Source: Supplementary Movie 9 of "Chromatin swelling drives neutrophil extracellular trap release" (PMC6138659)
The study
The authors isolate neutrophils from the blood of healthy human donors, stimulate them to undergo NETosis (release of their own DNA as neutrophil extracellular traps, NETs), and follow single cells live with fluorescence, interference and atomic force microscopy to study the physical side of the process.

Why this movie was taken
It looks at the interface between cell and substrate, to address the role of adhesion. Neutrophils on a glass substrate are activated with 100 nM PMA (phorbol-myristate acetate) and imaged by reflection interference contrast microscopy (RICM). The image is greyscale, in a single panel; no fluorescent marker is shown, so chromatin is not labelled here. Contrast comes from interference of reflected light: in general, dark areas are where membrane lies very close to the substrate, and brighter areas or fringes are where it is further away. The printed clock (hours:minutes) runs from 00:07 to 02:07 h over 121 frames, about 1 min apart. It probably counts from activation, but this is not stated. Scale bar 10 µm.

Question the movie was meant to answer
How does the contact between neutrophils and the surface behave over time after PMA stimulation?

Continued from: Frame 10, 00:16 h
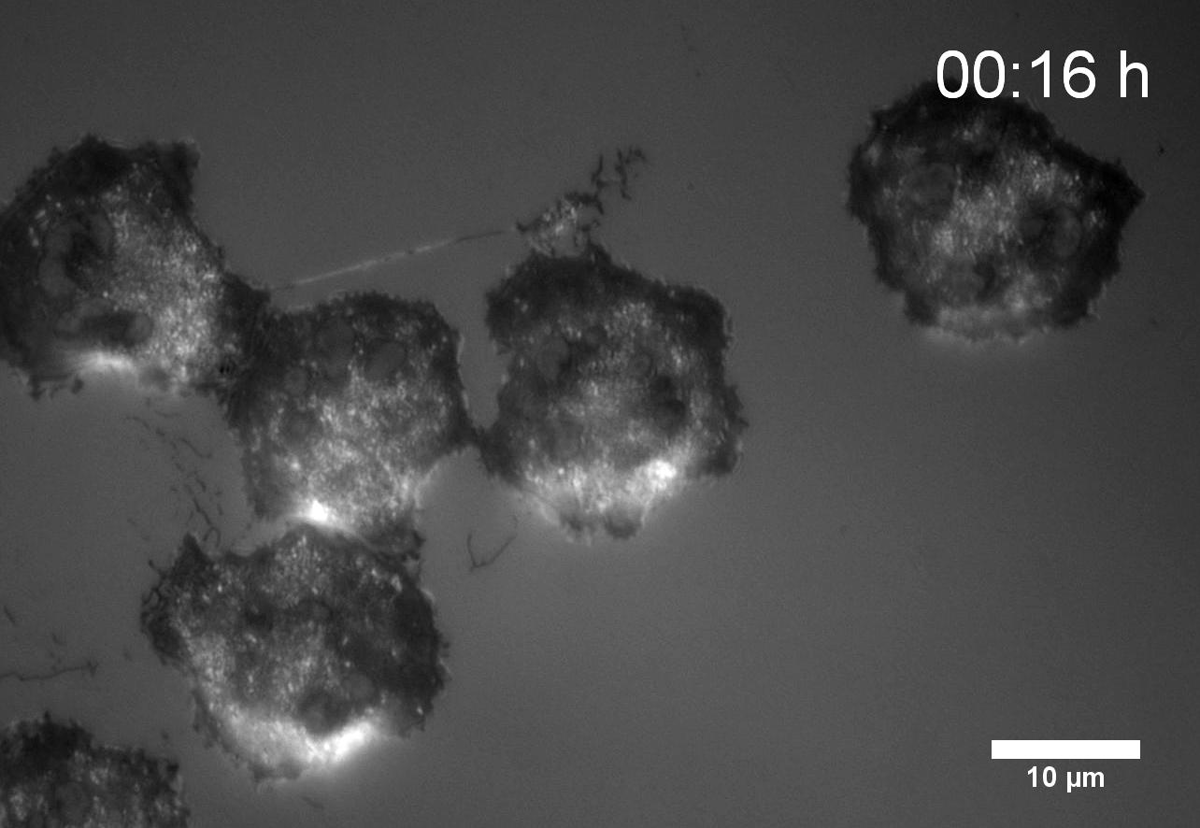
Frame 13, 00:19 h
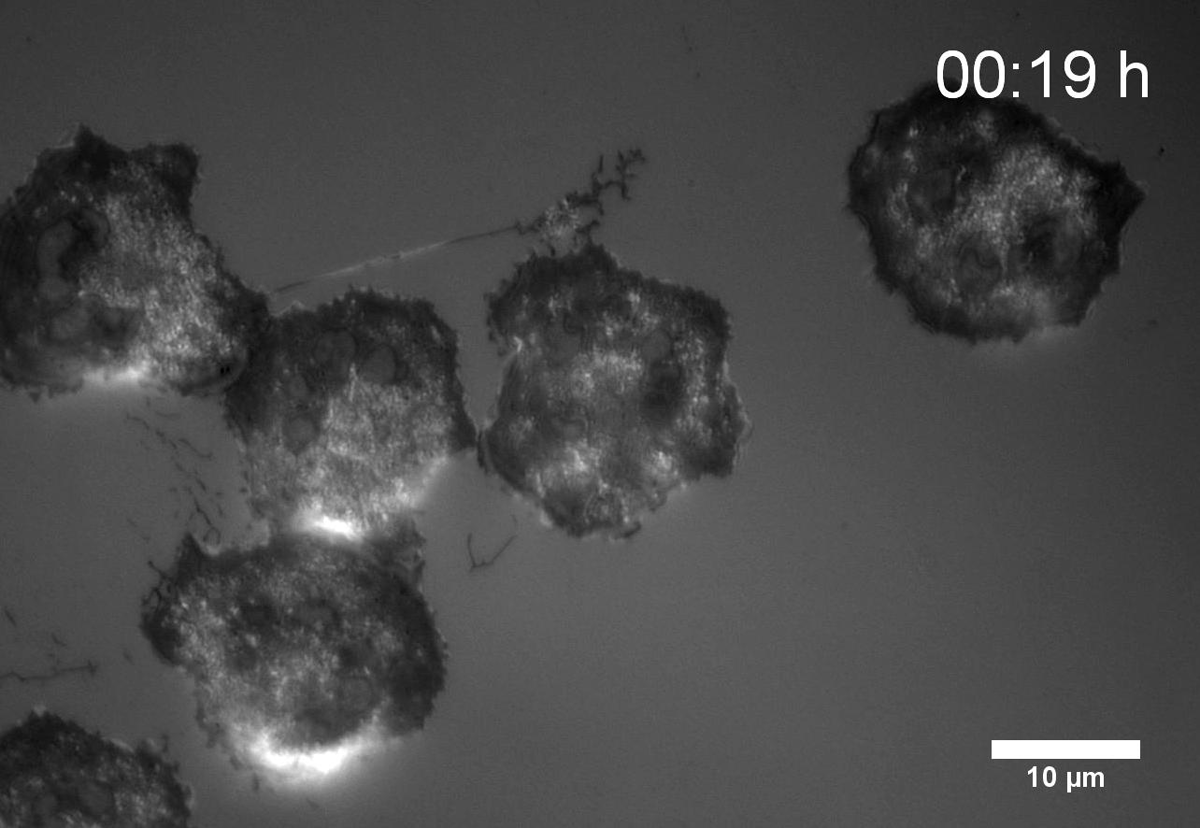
The neutrophils have nearly stopped gaining ground: their footprints grow by only a few per cent over these three minutes, and each instead sorts its underside into distinct zones of close and loose contact. The next cell holds its lower band raised for two minutes, then lowers most of it within the last, turning it into mottled, darker contact. Such a fast drop suggests membrane settling and integrins re-engaging more than slow outward growth. The isolated cell similarly re-seals its lower rim, so its lifting was temporary.

The central cell goes the other way on one side: a sharp boundary forms between its close contact and a raised granular area, and its concave margin lifts. The lowest cell darkens and rounds its interior while its crescent narrows and intensifies, with little dark rim left beyond it, probably because cortical tension pulls that edge up.

Rounded outlines in the central cell now stay in place for several minutes, which favours real organelles, probably nuclear lobes or vacuoles, over focus drift. No cell shows rupture.

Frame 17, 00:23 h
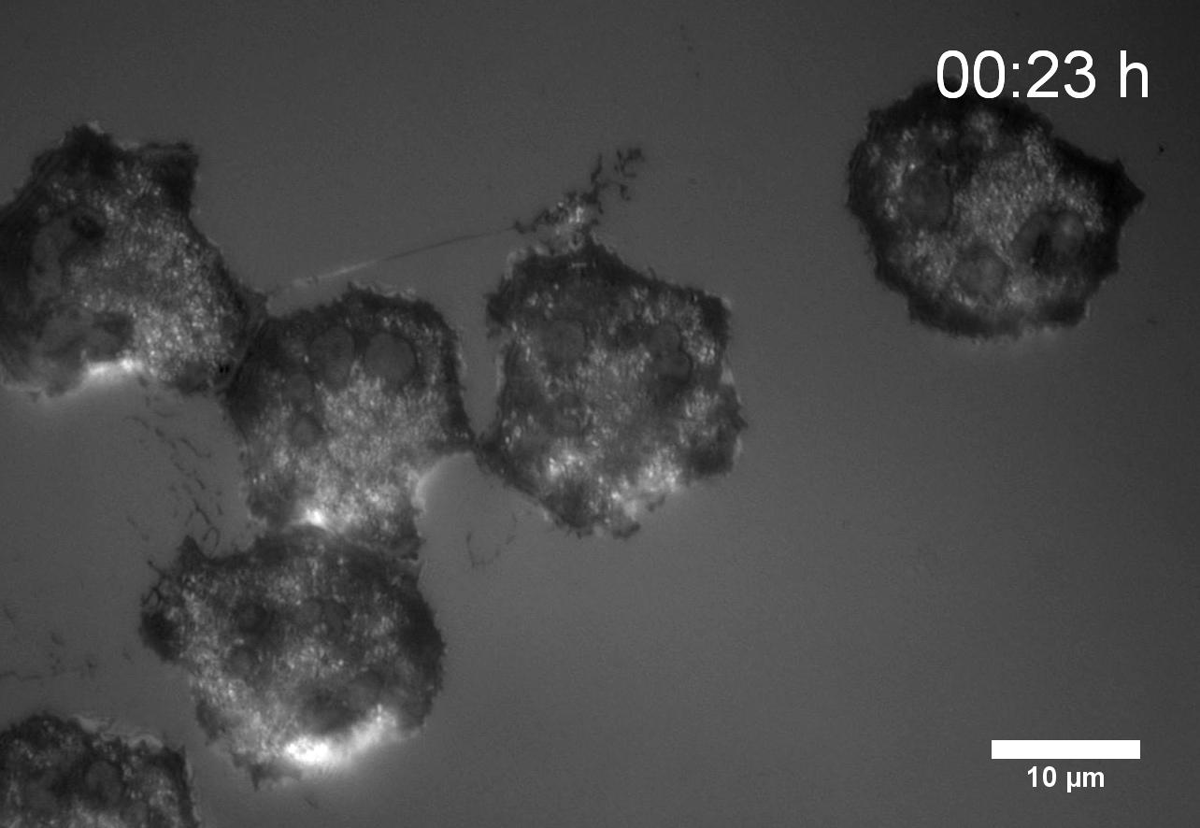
The central cell reverses the lifting of its lower margin and pulls its free edge into a taut arch. Its raised band first intensifies, peaking around 00:21, then shrinks to a small patch as darker, granular contact spreads into the corner beside the lowest cell. The small foot continues into the central cell, with a thin boundary facing the lowest cell. Between this foot and the bridge to the next cell, the margin curves inward, as cortical tension would bend an edge pinned at two adhesions.

The lowest cell regains contact along part of its bright crescent, while the next cell's lower band drops and lifts again. The isolated cell keeps its adhesive rim. Rounded zones roughly 3–4 µm wide persist or sharpen in several cells, favouring nuclear lobes, though vacuoles remain possible.

The V-shaped fibre on the glass breaks up within about two minutes, after 00:21, from a continuous line into a row of dots that keep the same positions. Abandoned membrane probably beads or is severed while its attachment points stay on the glass, so anchorage outlasts the fibre itself.

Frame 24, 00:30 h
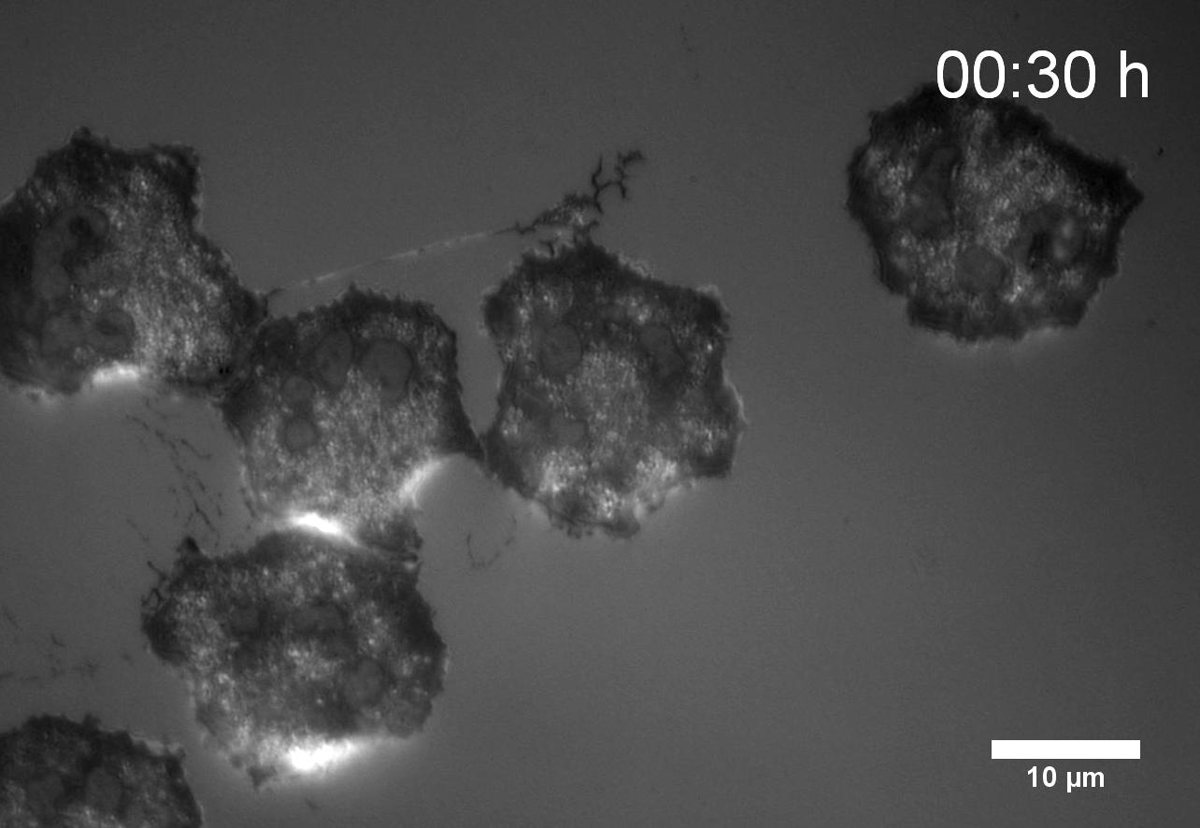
The neutrophils hold the footprint they reached by about 00:15: their outlines barely shift over these seven minutes, so remodelling happens almost entirely within it. The central cell is the most active, losing grip on the side facing the lowest cell. Its small raised spot lengthens within two minutes into a bright bar about 4–5 µm long, strongest around 00:27 and still present. Its concave free edge lifts, partly settles and lifts again, yet the arch hardly changes position, and the foot remains as a narrow dark wedge. Cortical contraction between the pinned foot and the bridge would explain the lifting, with no sign that either anchor is yielding.

The lowest cell lowers the outer-flank end of its crescent, while its dark interior patch gives way to a discrete disc. Similar discs, roughly 2–4 µm wide, sharpen in the next cell, and the central cell keeps several. Their number and persistence fit nuclear lobes pressed near the basal membrane, although without a DNA label vacuoles remain possible. No cell ruptures.

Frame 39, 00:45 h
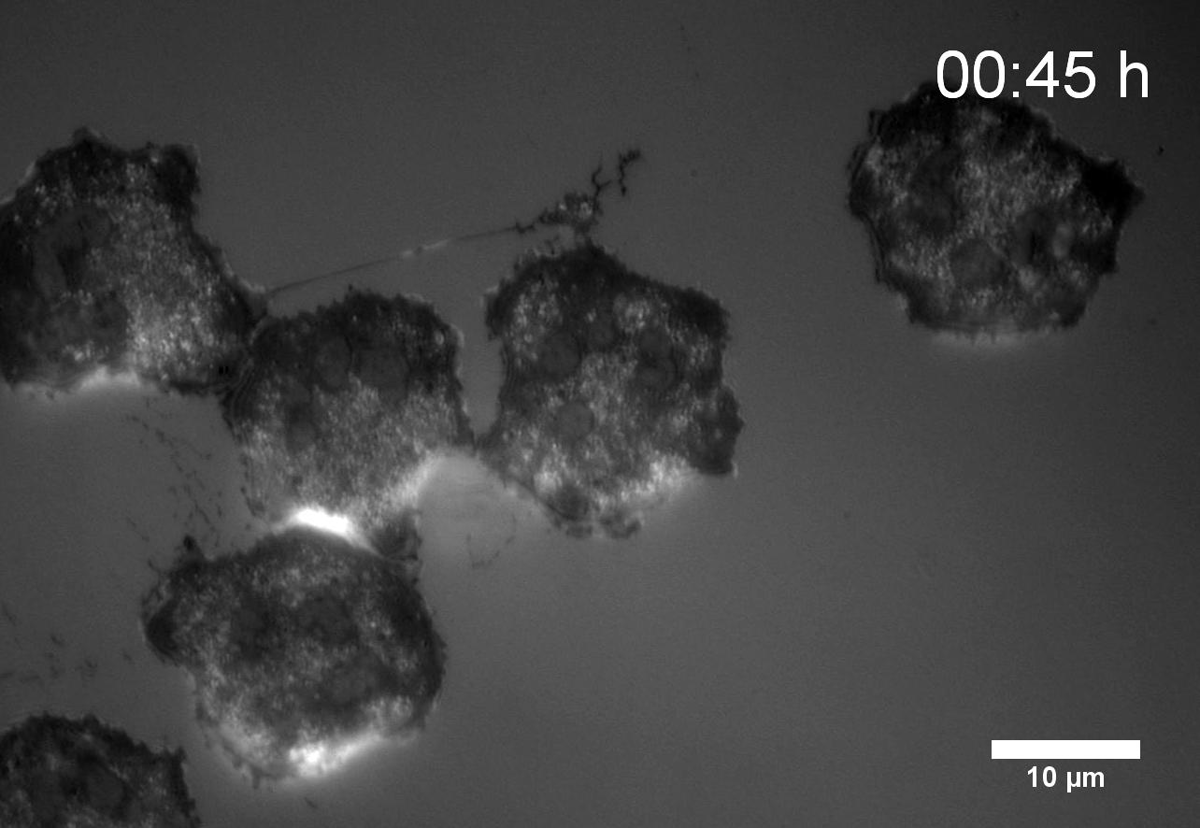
The neutrophils hold nearly fixed footprints while they keep lifting selected edges between firm anchors. The central cell keeps its raised bar facing the lowest cell, and its foot stays anchored and fills out as a dark wedge, so this corner is probably still under cortical tension. In the last few minutes a rounded body about 5–6 µm across, ringed by interference fringes, drifts past the lowest cell and into the space beneath the arch; it is unattached, probably a small loose cell or shed bleb. Its glow explains the haze there and the pale look of the bridge to the next cell, so neither shows lost adhesion.

The next cell raises a band inside its lower margin, leaving small dark lobes attached outside it. Fine parallel lines appear along edges of the central, lowest and isolated cells, probably fringes from gently lifting or folded membrane: perhaps early retraction rather than spreading. The lowest cell gains close contact only slightly.

The tether becomes a thin dark line, consistent with settling nearer the glass. Several discs remain separate in the central and next cells, so if they are nuclear lobes, they have not visibly merged.

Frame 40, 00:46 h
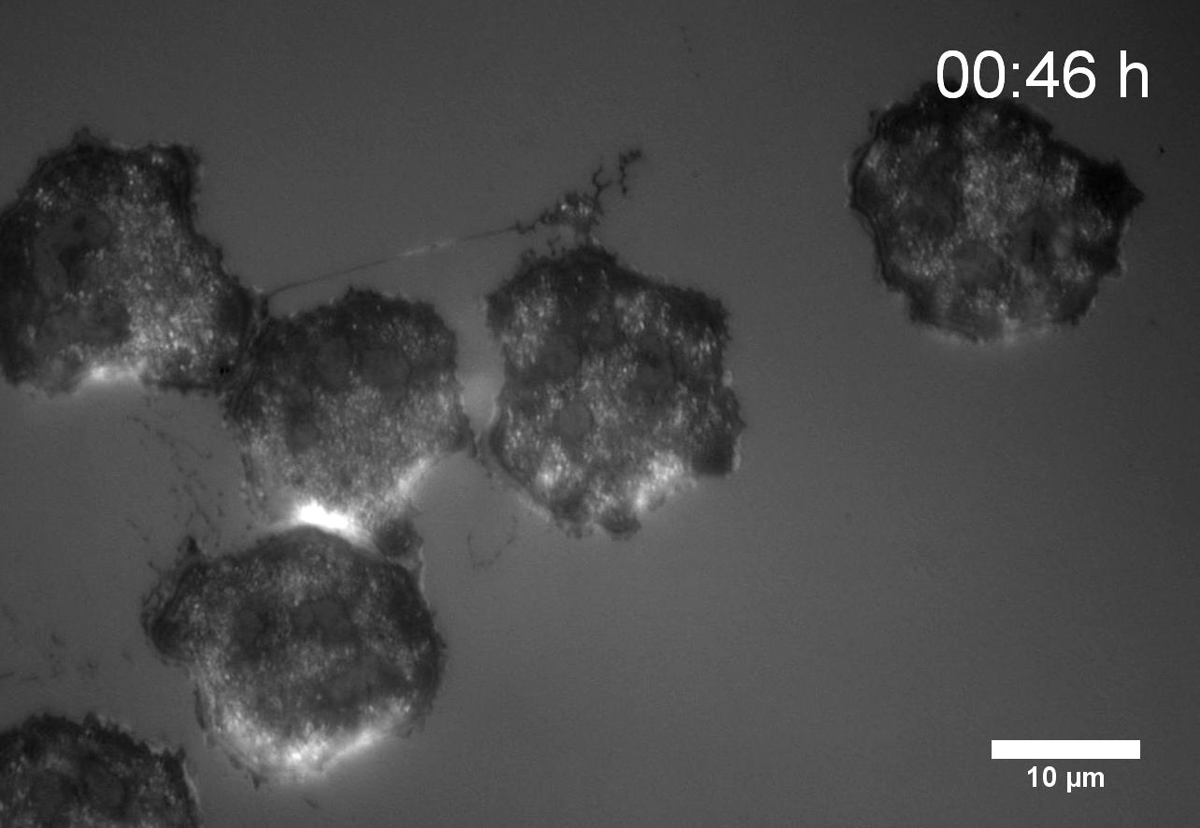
The central cell keeps its hold on the next cell, and little remodels within this minute. The bridge between them looks thinner and paler on the next cell's side, but the rounded body that lay beneath the arch has moved into the gap between these two cells and its glow now fills that gap. Stray reflection from it, perhaps with a brief local lift as it passes, explains the paling better than a failing adhesion does, and a dark thread still joins the margins.

The central cell's foot stays put but rounds into a dark disc about 2–3 µm across, with a pale fringe on its outer side, so it keeps its grip while its outline contracts. The haze beneath the arch has gone, as expected if it came from the moving body rather than from arch membrane.

The lowest cell spreads its lifting along its lower rim: the bright crescent dims at its peak but lengthens and broadens. Its dark side lobe also breaks into pale stripes, consistent with partial lifting there. It keeps its footprint, and no cell ruptures.

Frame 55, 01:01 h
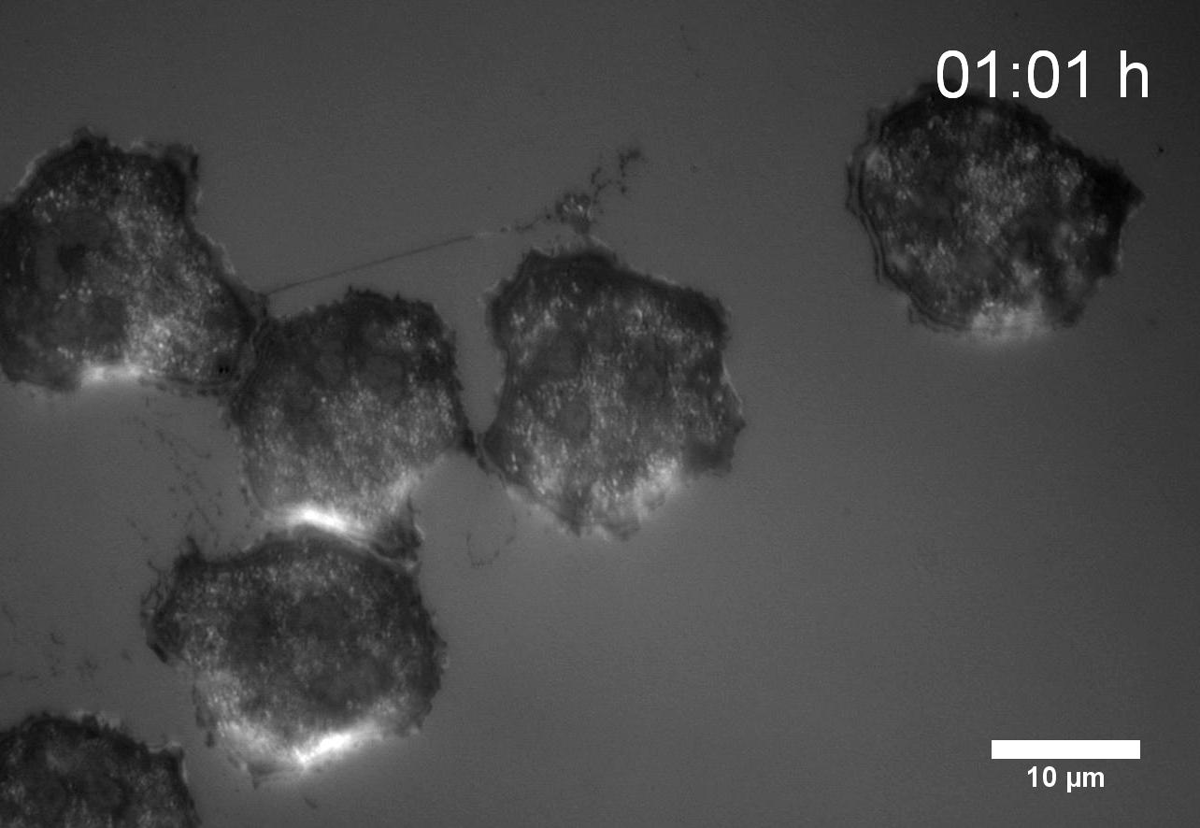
The neutrophils hold their footprints for another 15 minutes and become steadily calmer: minute-to-minute change in contact falls, while close contact slowly increases in the central and lowest cells. Their margins also become more layered, suggesting that edges are thinning, lifting or folding while the anchors hold. Paired dark and pale lines build up along the isolated and outermost cells from about 00:53, too persistent to be flicker. Declining protrusion under continued cortical tension could produce this, as could early cytoskeletal breakdown; RICM cannot separate them. The next cell's outer corner and small lower lobes pale, so their close contact probably weakens.

The central cell keeps its link to the next cell throughout, and the link darkens as it consolidates. Its foot opens within five minutes from a disc into a folded, striped wedge, still anchored, while its raised bar narrows. The lowest cell's underside becomes more evenly dark and its discs blur, which could reflect reshaping nuclear lobes or wider close contact. Its lower crescent persists, so detachment stays local, and no cell visibly ruptures.

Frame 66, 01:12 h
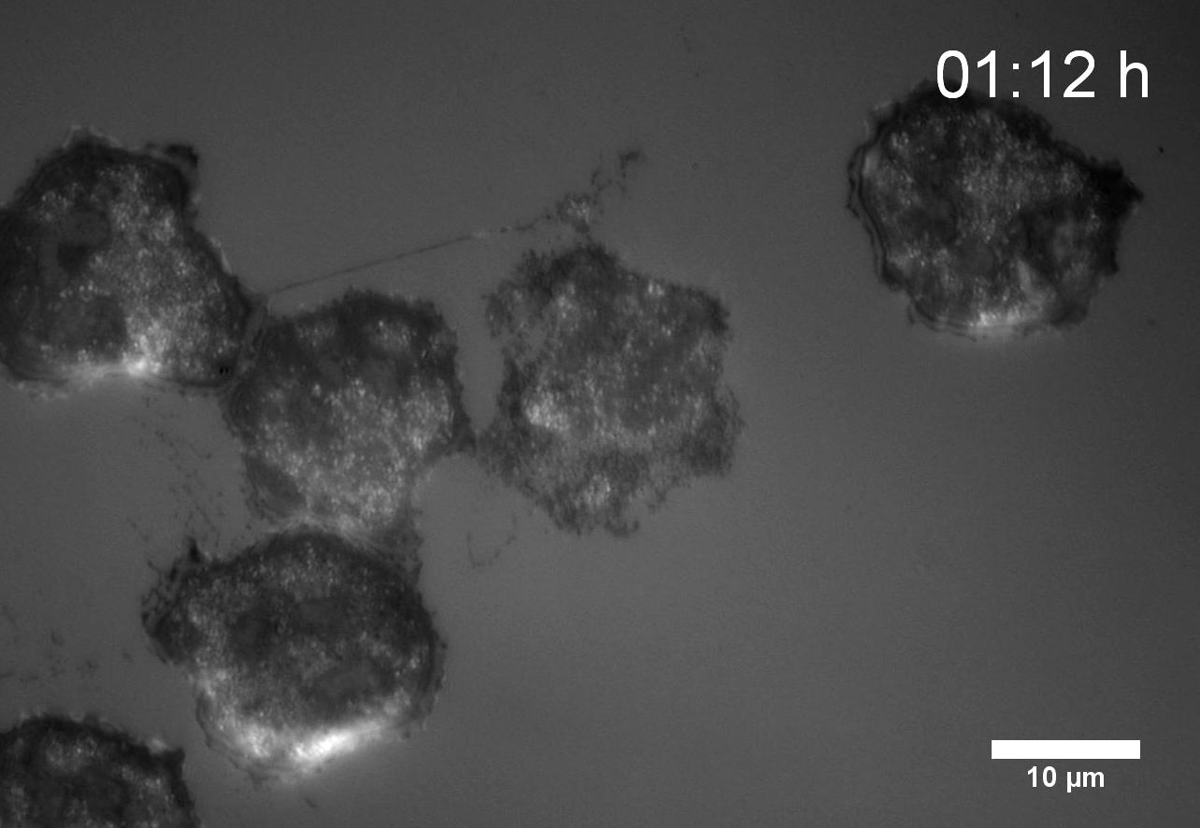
The next cell abruptly loses its organised grip on the glass, most likely because its body begins to round up and pull away from its spread margin. Its raised lower band fades by 01:07; between 01:08 and 01:10 most of its dark contact breaks into a pale, flecked mosaic and its discs are lost; by 01:12 a bright arc a few micrometres inside the lower margin marks a new inner edge of the body. The outline stays almost in place with dark spiky remnants, so adherent membrane and anchors are left behind as the body leaves them. Failing cortical actin would allow this: in neutrophils undergoing NETosis in response to Candida, elastase degrades F-actin and the cells stop moving and round up (PMC4471680). Permeabilisation could also weaken RICM contrast, but without a DNA or permeability marker, rupture and NET release remain unproven.

The central cell may be following. Its long-lasting raised bar dims from about 01:08 and is gone by 01:12, while the arch edge and foot pale, as if cortical tension had dropped. The lowest cell keeps its crescent, and the outermost and isolated cells still hold strong dark contact, so timing differs between cells.

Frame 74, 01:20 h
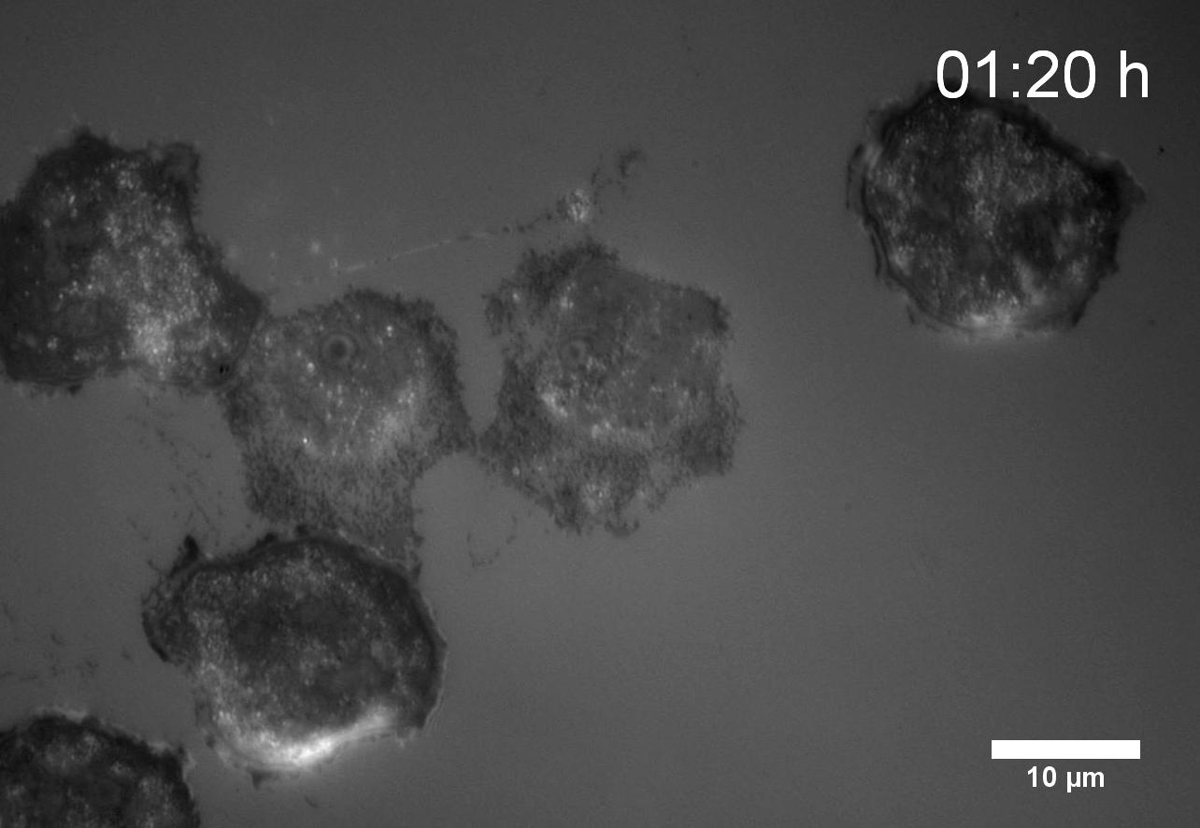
The central cell now rounds up in the same way as the next cell, which supports my suspicion that it was following. Between about 01:13 and 01:16 its dark contact breaks up into a peripheral mosaic of short dark flecks, and its foot dissolves into that mosaic. Inside it a smooth, pale round zone about 11–12 µm across emerges, bordered by a bright arc and sharpest from 01:19; the next cell forms a similar one. The body has probably drawn in to this disc, and the arc is where its side rises from the glass. The outline and the link to the next cell barely move, so the mosaic is most likely membrane left on residual anchors.

The earlier discs are lost, and in the central cell a faintly ringed spot appears near where one had been, perhaps a dimple or a remnant close to the glass. Swollen, decondensed chromatin filling the rounded body would fit, but RICM cannot show it, and nothing here shows NET release.

The outermost cell loses its bright lower margin and layered edge lines by 01:20. A similar dimming preceded the central cell's collapse, so it may be next. The lowest cell keeps its crescent, and the isolated cell stays firmly attached.

